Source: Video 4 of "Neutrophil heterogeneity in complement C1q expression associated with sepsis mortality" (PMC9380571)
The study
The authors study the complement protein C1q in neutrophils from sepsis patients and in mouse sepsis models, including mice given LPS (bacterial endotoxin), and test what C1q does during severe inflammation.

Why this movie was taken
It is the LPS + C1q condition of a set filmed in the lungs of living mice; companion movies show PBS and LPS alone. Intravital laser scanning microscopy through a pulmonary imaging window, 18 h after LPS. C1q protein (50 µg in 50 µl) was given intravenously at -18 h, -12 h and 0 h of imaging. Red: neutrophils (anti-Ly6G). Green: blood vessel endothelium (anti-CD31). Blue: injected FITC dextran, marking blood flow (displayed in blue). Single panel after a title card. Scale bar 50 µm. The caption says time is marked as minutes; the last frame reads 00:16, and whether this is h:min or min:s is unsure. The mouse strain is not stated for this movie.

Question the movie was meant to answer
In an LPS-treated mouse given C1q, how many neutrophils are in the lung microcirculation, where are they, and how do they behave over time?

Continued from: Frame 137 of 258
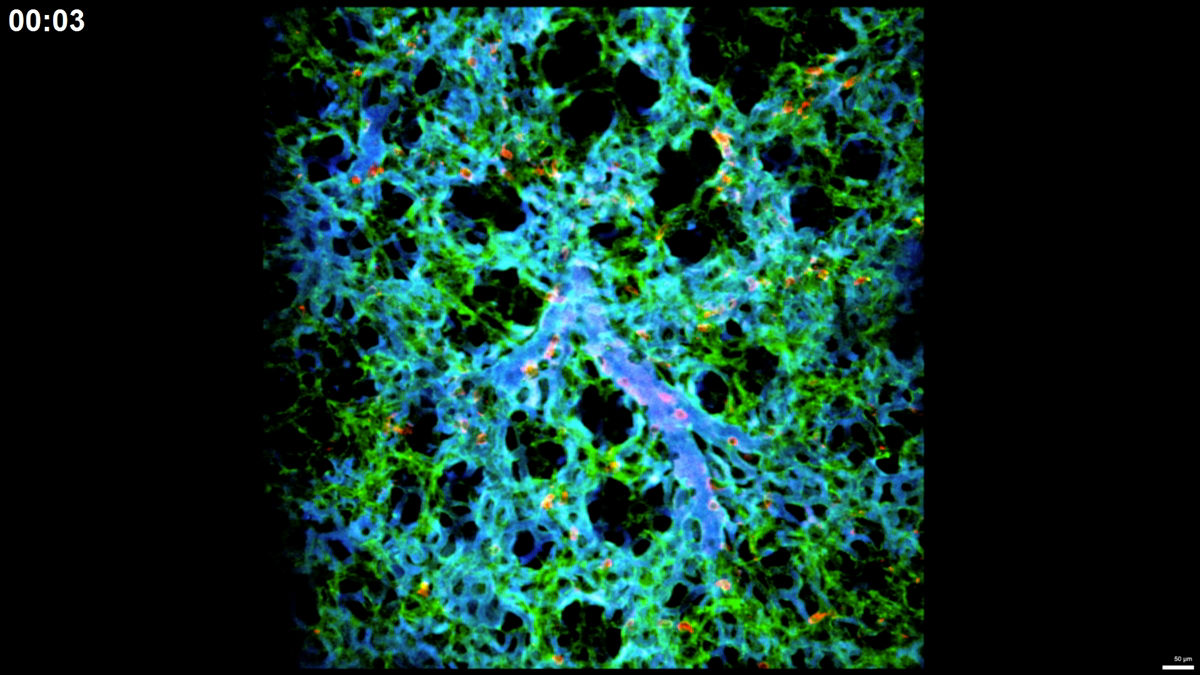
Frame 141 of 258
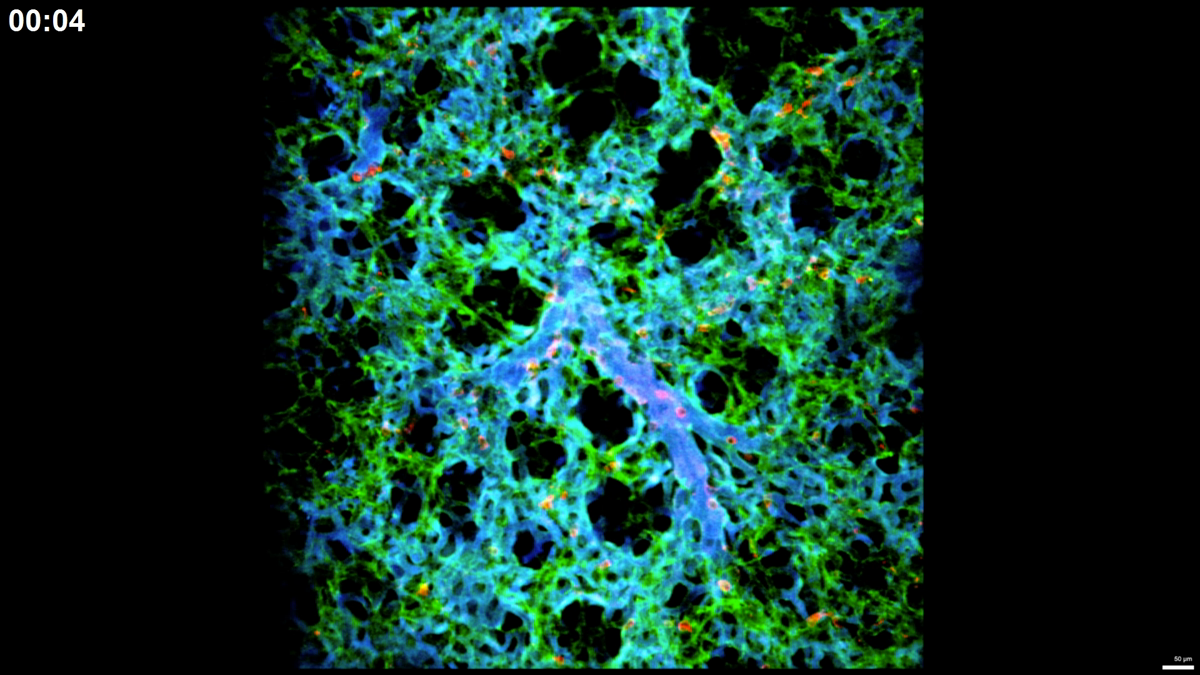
Neutrophil retention extends through a fourth clock step, and this is the cleanest comparison so far: the alveolar outlines barely differ between 00:03 and 00:04, so depth or lung inflation confounds it less. In the right branch the rearmost of the two bright cells, the lower rimmed cell and the one in the side branch move only a small fraction of a cell diameter, while the leading cell edges further toward the fork, by nearly half a diameter. The vessel walls do not shift with it and dextran fills the lumen around these cells. That fits cells adherent to the wall and crawling slowly, in fits and starts, rather than cells fixed in place.

The neutrophils above and left of the fork also persist, so they were not caught only in passing. The two cells that lay where the small upper-left vessel meets the capillary mesh now sit just inside that vessel's lumen, so they have probably begun to enter it from the mesh.

Retention is not uniform. In the capillaries well below and left of the left branch, a small group has dimmed and its cells look more separated, so one may have deformed and moved on; a local focus change remains possible.

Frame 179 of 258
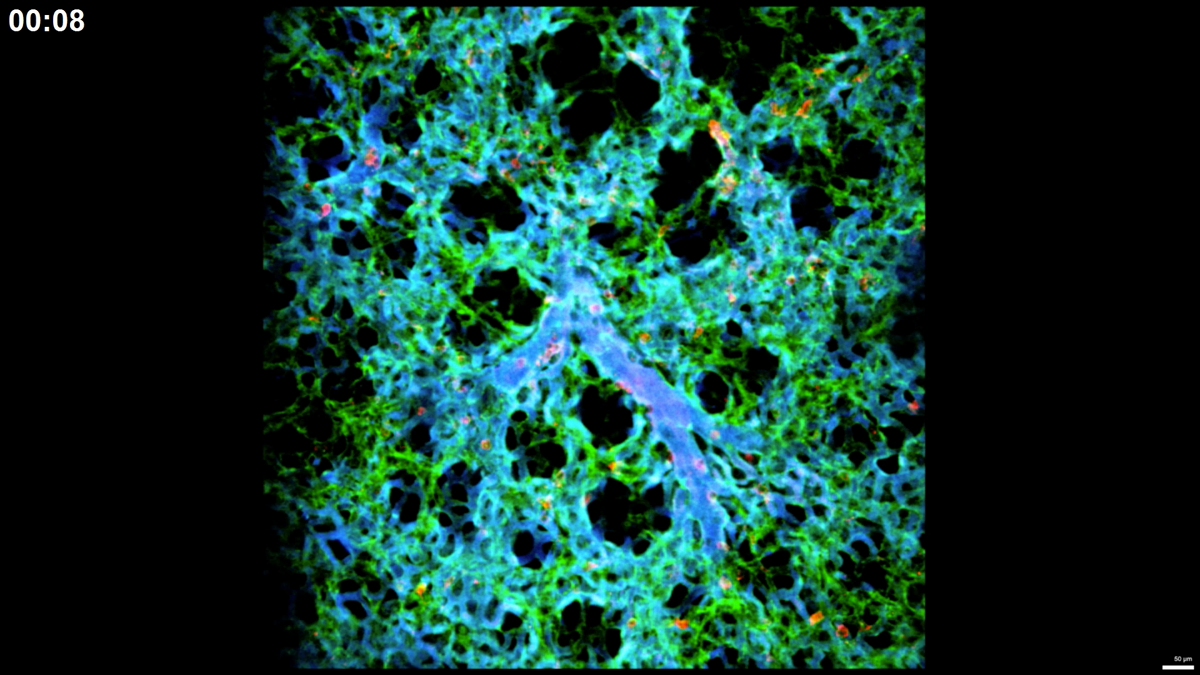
Neutrophils in the larger vessel are crawling along it toward the fork while many capillary cells stay lodged. By 00:06 the leading cell of the mid-branch pair has gone on by more than a cell diameter and is fading, and the one behind has followed by about one. Neither is seen at 00:07 or 00:08; they may have been released or gone out of focus, because the capillary view also changes at 00:07. Cells in the side branch and on both walls of the lower right branch move the same way, usually by half a diameter or less per step. A cell near the fork, first clear at 00:07, holds its site at 00:08. In other work, neutrophils crawl on vessel walls through Mac-1, usually across or against the flow (PMC4192594), but flow direction is unknown here.

In the small upper-left vessel, the pair that entered from the mesh has advanced about two cell diameters along the lumen, and a bright cell has lodged in the mesh behind it. In the capillaries, a rimmed cell below the left branch hardly moves, while several above and left of the fork elongate at 00:06 and fade by 00:08, perhaps squeezing onward.

One Ly6G-positive profile, brightest at 00:06, lies in a gap between tributaries of the side branch with neither dextran nor CD31 signal, so it may be outside the vessels. No large aggregate has formed.

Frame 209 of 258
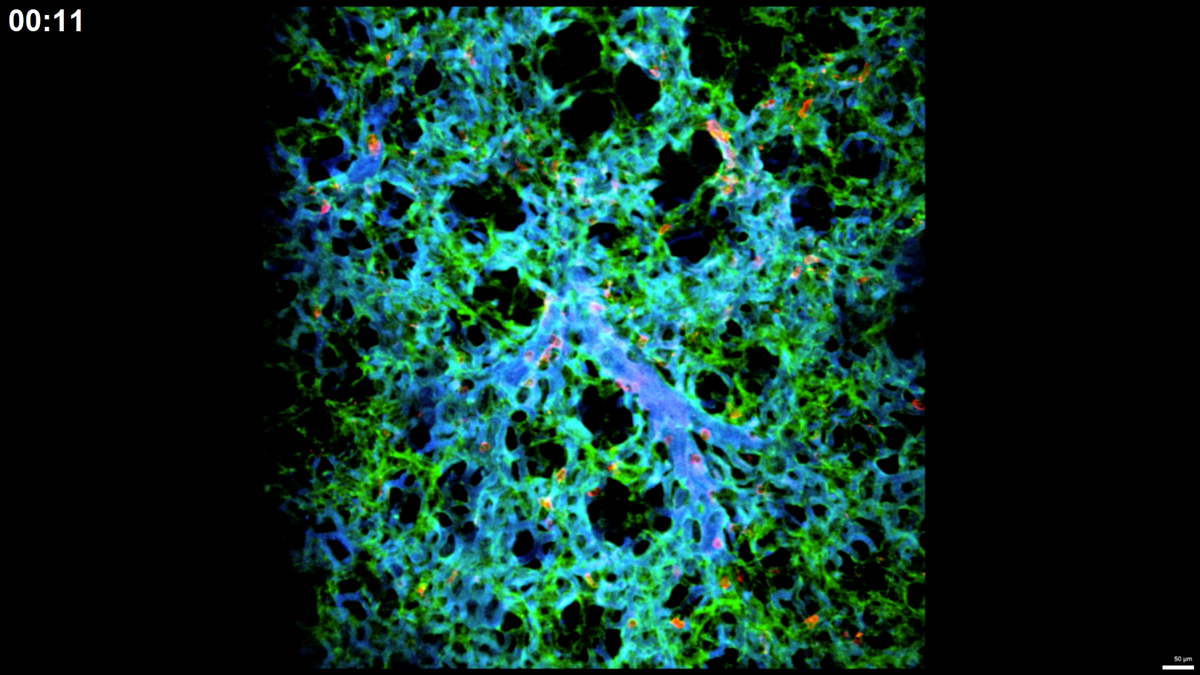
Neutrophils keep crawling slowly in the wide vessels while capillary cells mostly stay put. From 00:08 to 00:11 the rimmed cell in the side branch advances toward its mouth, one on each wall of the right branch moves toward the fork, and one in the left branch approaches it too, each by roughly a cell diameter in total, while the vessel walls stay fixed. Travel in a common direction, in small steps, fits adhesion with crawling better than repeated release and capture. It is not universal: the cell near the fork pauses at one site, and a cell that appears at the lower end of the right branch at 00:09 stays there.

In the small upper-left vessel, the pair now stretches along the lumen and is about one diameter farther from the mesh. The bright cell in that mesh and the rimmed cell below the left branch hardly move, and the elongated file beside the upper-right alveolus persists. A cell at the left margin of the large lower alveolus creeps along it by less than a diameter.

Dextran weakens along the left branch and in the mesh beyond it, but CD31 fades there too. The tissue probably tilted slightly out of focus, so this is not good evidence of lost perfusion.

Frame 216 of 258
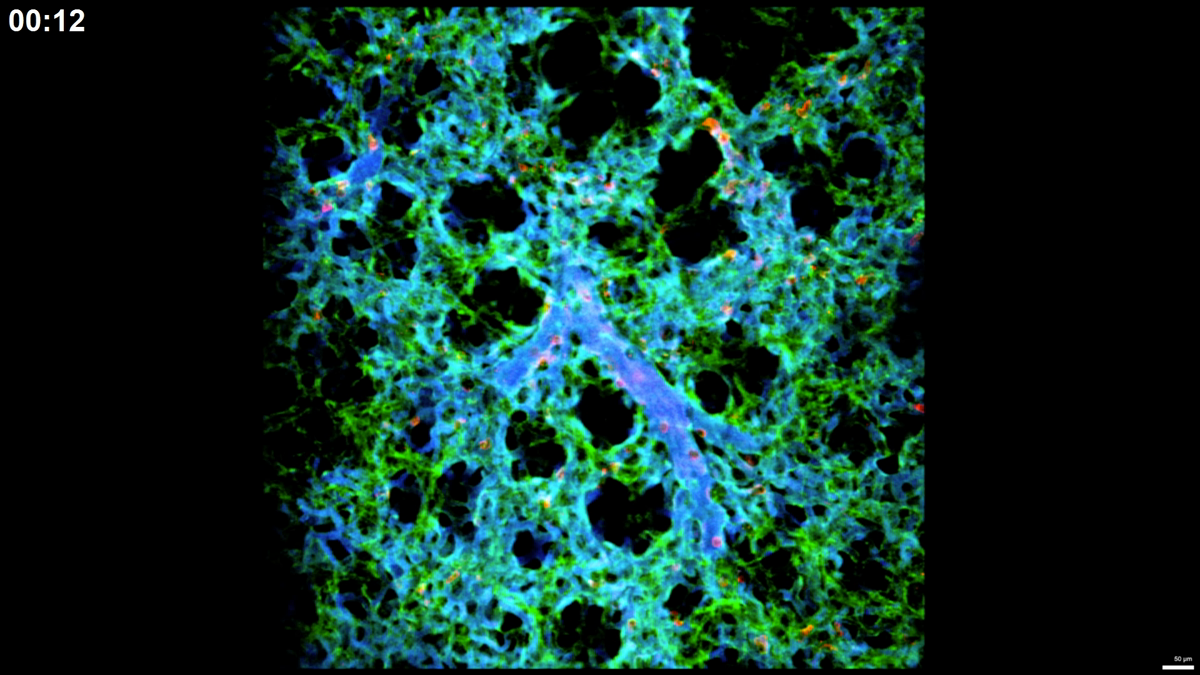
Most neutrophils remain held or creeping through the step to 00:12. Ly6G-positive cells keep their sites along the left branch and at the lower end of the right branch, and the side-branch cell has just reached the mouth. The rimmed cell now in the right branch opposite that mouth is probably one that had been moving up the far wall: at 00:11 it lay about one cell diameter lower, so it need not be a new arrival from the blood. The rimmed cell lower in the branch has also edged toward the fork, and the one at the fork lies a little farther into the trunk.

Dextran again fills the left branch sharply, which supports a focus change rather than lost perfusion at 00:11. The airspaces are wider and clearer, as at 00:02, so the level of the lung has shifted again. The cell fading from the septum between the two upper-right alveoli, and those appearing in the mesh right of the fork, may therefore not be real departures or arrivals.

The file beside the upper-right alveolus persists but looks more broken up. In the small upper-left vessel the crawling group is more compact and keeps the ground it gained, while another cell brightens at the vessel's mouth, where the mesh opens into it.

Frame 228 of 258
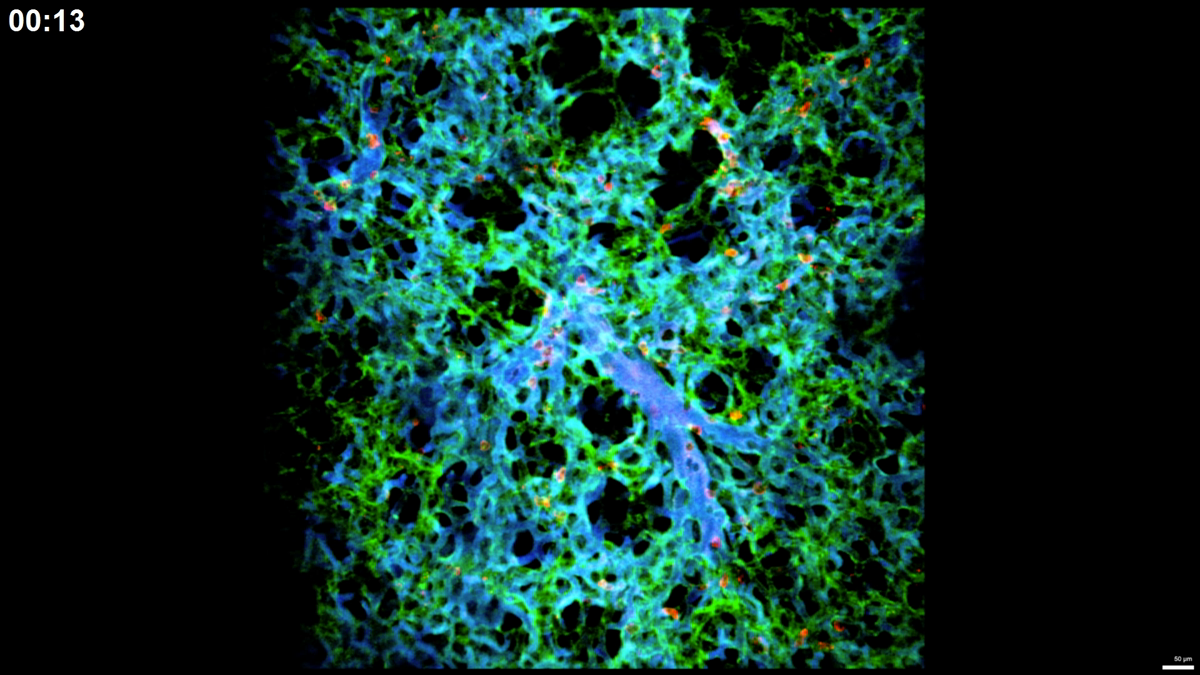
Most neutrophils are still held or moving slowly at 00:13, although the view has moved to a shallower-looking level: CD31-positive capillaries again cross the airspaces and overlie the fork. The cell in the septum between the two upper-right alveoli is visible again and the file beside them is continuous, so their fading and break-up at 00:12 were probably depth effects, not departures. The crawling group in the small upper-left vessel holds its place this step, with the second cell still at the vessel's mouth.

In the larger vessel, Ly6G-positive cells persist at the lower right branch and at the side-branch mouth, where the cell that came along the side branch is now pressed into the angle. The rimmed cell on the opposite wall is no longer beside it; a fainter profile lies one to two cell diameters closer to the fork and may be the same cell still advancing. Just below the mouth, two small rounded profiles exclude dextran but carry little Ly6G. They may be other blood cells or platelet clumps held at the wall; no label here identifies them.

Several rimmed cells now stand out around the left branch, and two at the fork. With capillaries overlying both places, some may lie in the mesh rather than on the vessel wall, so this is not secure evidence of recruitment.

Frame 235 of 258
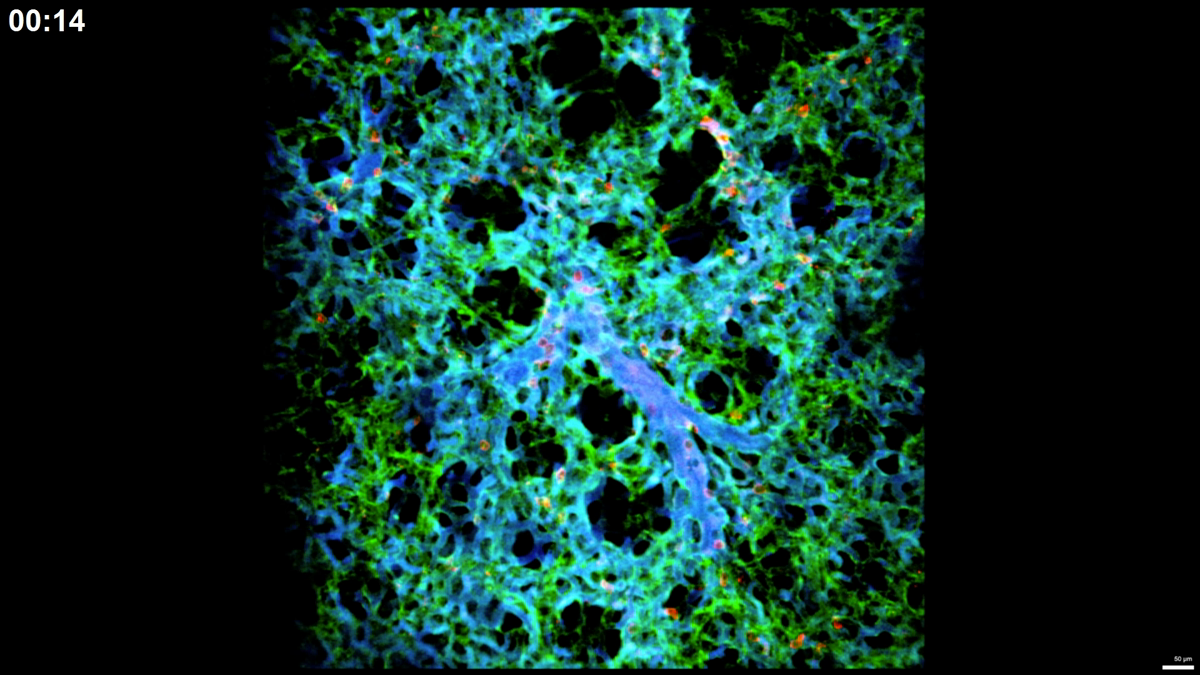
Retention continues to dominate at 00:14, with small local rearrangements. Ly6G-positive neutrophils keep their places in the file beside the upper-right alveolus, at the top of the fork, at the side-branch mouth and along the lower right branch. The last of these are in a dextran-filled lumen and hardly move this step, as adherent cells pausing between bouts of crawling would. The small dextran-excluding profiles below the mouth also stay.

Around the left branch the group now looks smaller, and the bright cell between the fork and the adjoining alveolus has nearly faded. Two rimmed cells there have edged toward the fork. Some of the others may have moved on, but CD31-positive capillaries overlie the branch less than at 00:13, so a depth change could also have removed cells lying in the mesh.

In the small upper-left vessel, the leading cells have crept farther from the mesh, and the second cell remains at the mouth, as if about to follow. No large aggregate has formed.

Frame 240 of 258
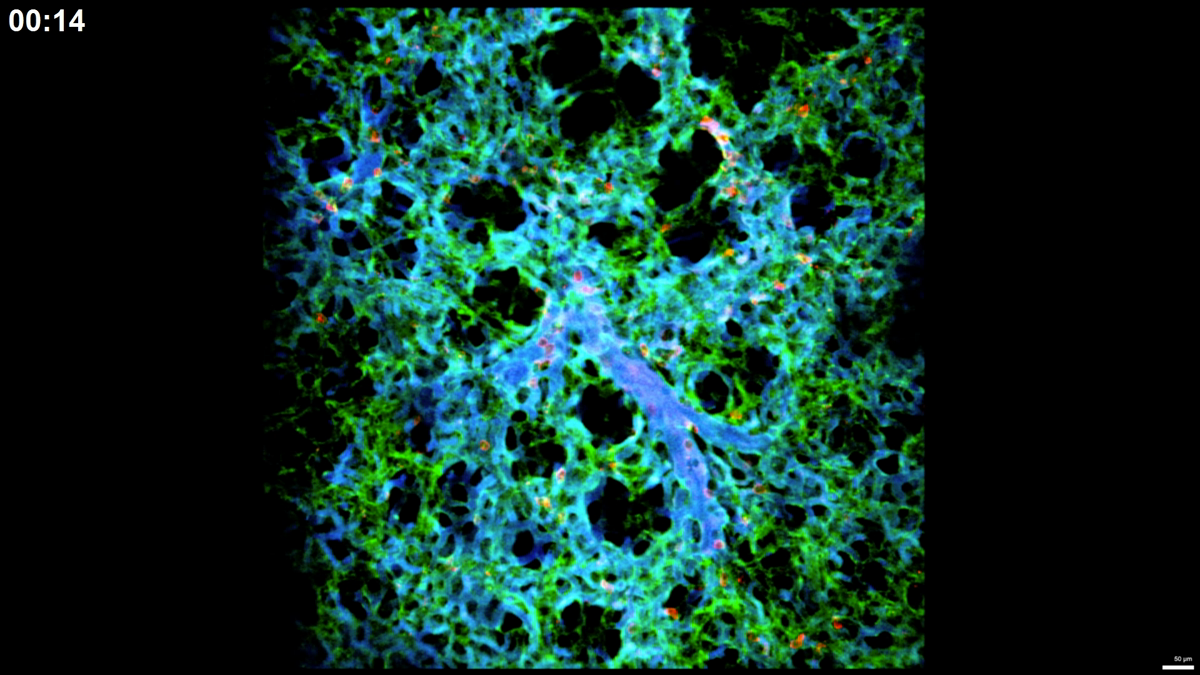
The lung shows no new behaviour: the clock still reads 00:14, and every Ly6G-positive neutrophil, dextran-filled vessel and alveolar outline matches the previous frame, so this is the same scan held. It adds no time to the retention or crawling record, and the smaller left-branch group stays unexplained.

The held scan does show how the most persistent group is arranged. Beside the upper-right alveolus, several neutrophils sit almost end to end along the curved alveolar margin, as expected if one lodged cell slows those behind it in a narrow vessel, though each could also be held by its own adhesion. Dextran signal overlaps the file, so some plasma probably still reaches that segment, but signal from vessels just above or below could look the same. Dextran also cannot show whether red cells get past. At 00:15, cells leaving one end of the file would favour slow transit over a fixed plug.

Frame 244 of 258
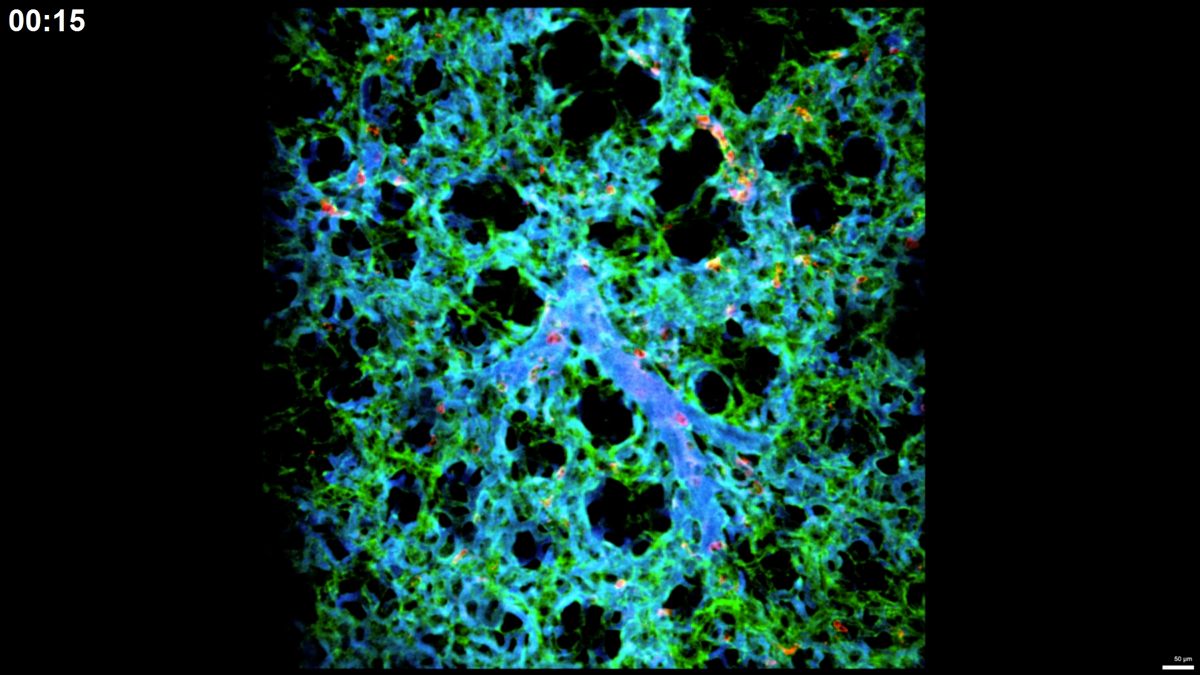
Neutrophils in the larger vessel have crawled on toward the fork at 00:15. The bright Ly6G-positive cell where the right branch divides is most simply the one that lay at the side-branch mouth at 00:14: it has moved a little over one cell diameter, and the mouth is now empty. The rimmed cell just below has dimmed but keeps its site. In the left branch, one bright cell sits about a diameter nearer the fork than the rimmed cells of 00:14 and is probably one of them, and the two cells at the top of the fork are reduced to one small signal, perhaps because one has passed deeper. The alveolar view has changed more than at most steps, so losses here could also be depth effects. The cell at the lower right branch stays.

The file beside the upper-right alveolus persists, but Ly6G is now stronger at its lower end. Cells may be gathering there, yet the upper end is not empty, so slow transit is only weakly favoured over a fixed plug. In the small upper-left vessel the second cell has moved up from the mouth into the lumen. The long-lasting rimmed cell below the left branch is no longer visible and may have moved on. Dextran still fills the vessels.

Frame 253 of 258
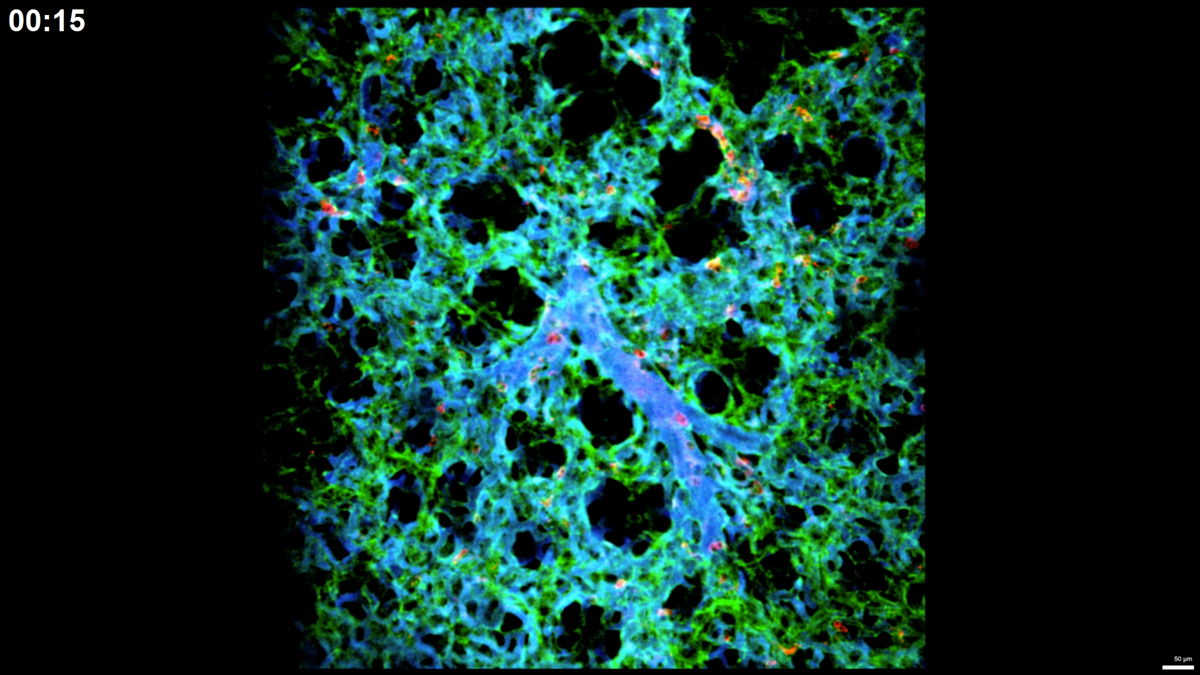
The lung shows no new behaviour: the clock still reads 00:15, and every neutrophil, plasma-filled vessel and alveolar outline is unchanged, so this is the same scan held. It adds no time to the retention record and does not settle whether the file beside the upper-right alveolus is creeping or plugged.

The held scan does refine the left branch. Besides the bright neutrophil in the lumen near the fork, a few smaller, fainter Ly6G-positive profiles remain along its lower margin, where the large vessel borders the capillary mesh. These may be cells lodged in adjoining capillaries or partly out of focus, so the smaller group at 00:15 is only weak evidence of release. The faint Ly6G haze also persists in the upper right branch. It has lasted through every scan and resembles that in the companion PBS lung, so it is probably unbound antibody or spill-over rather than fast-moving cells.

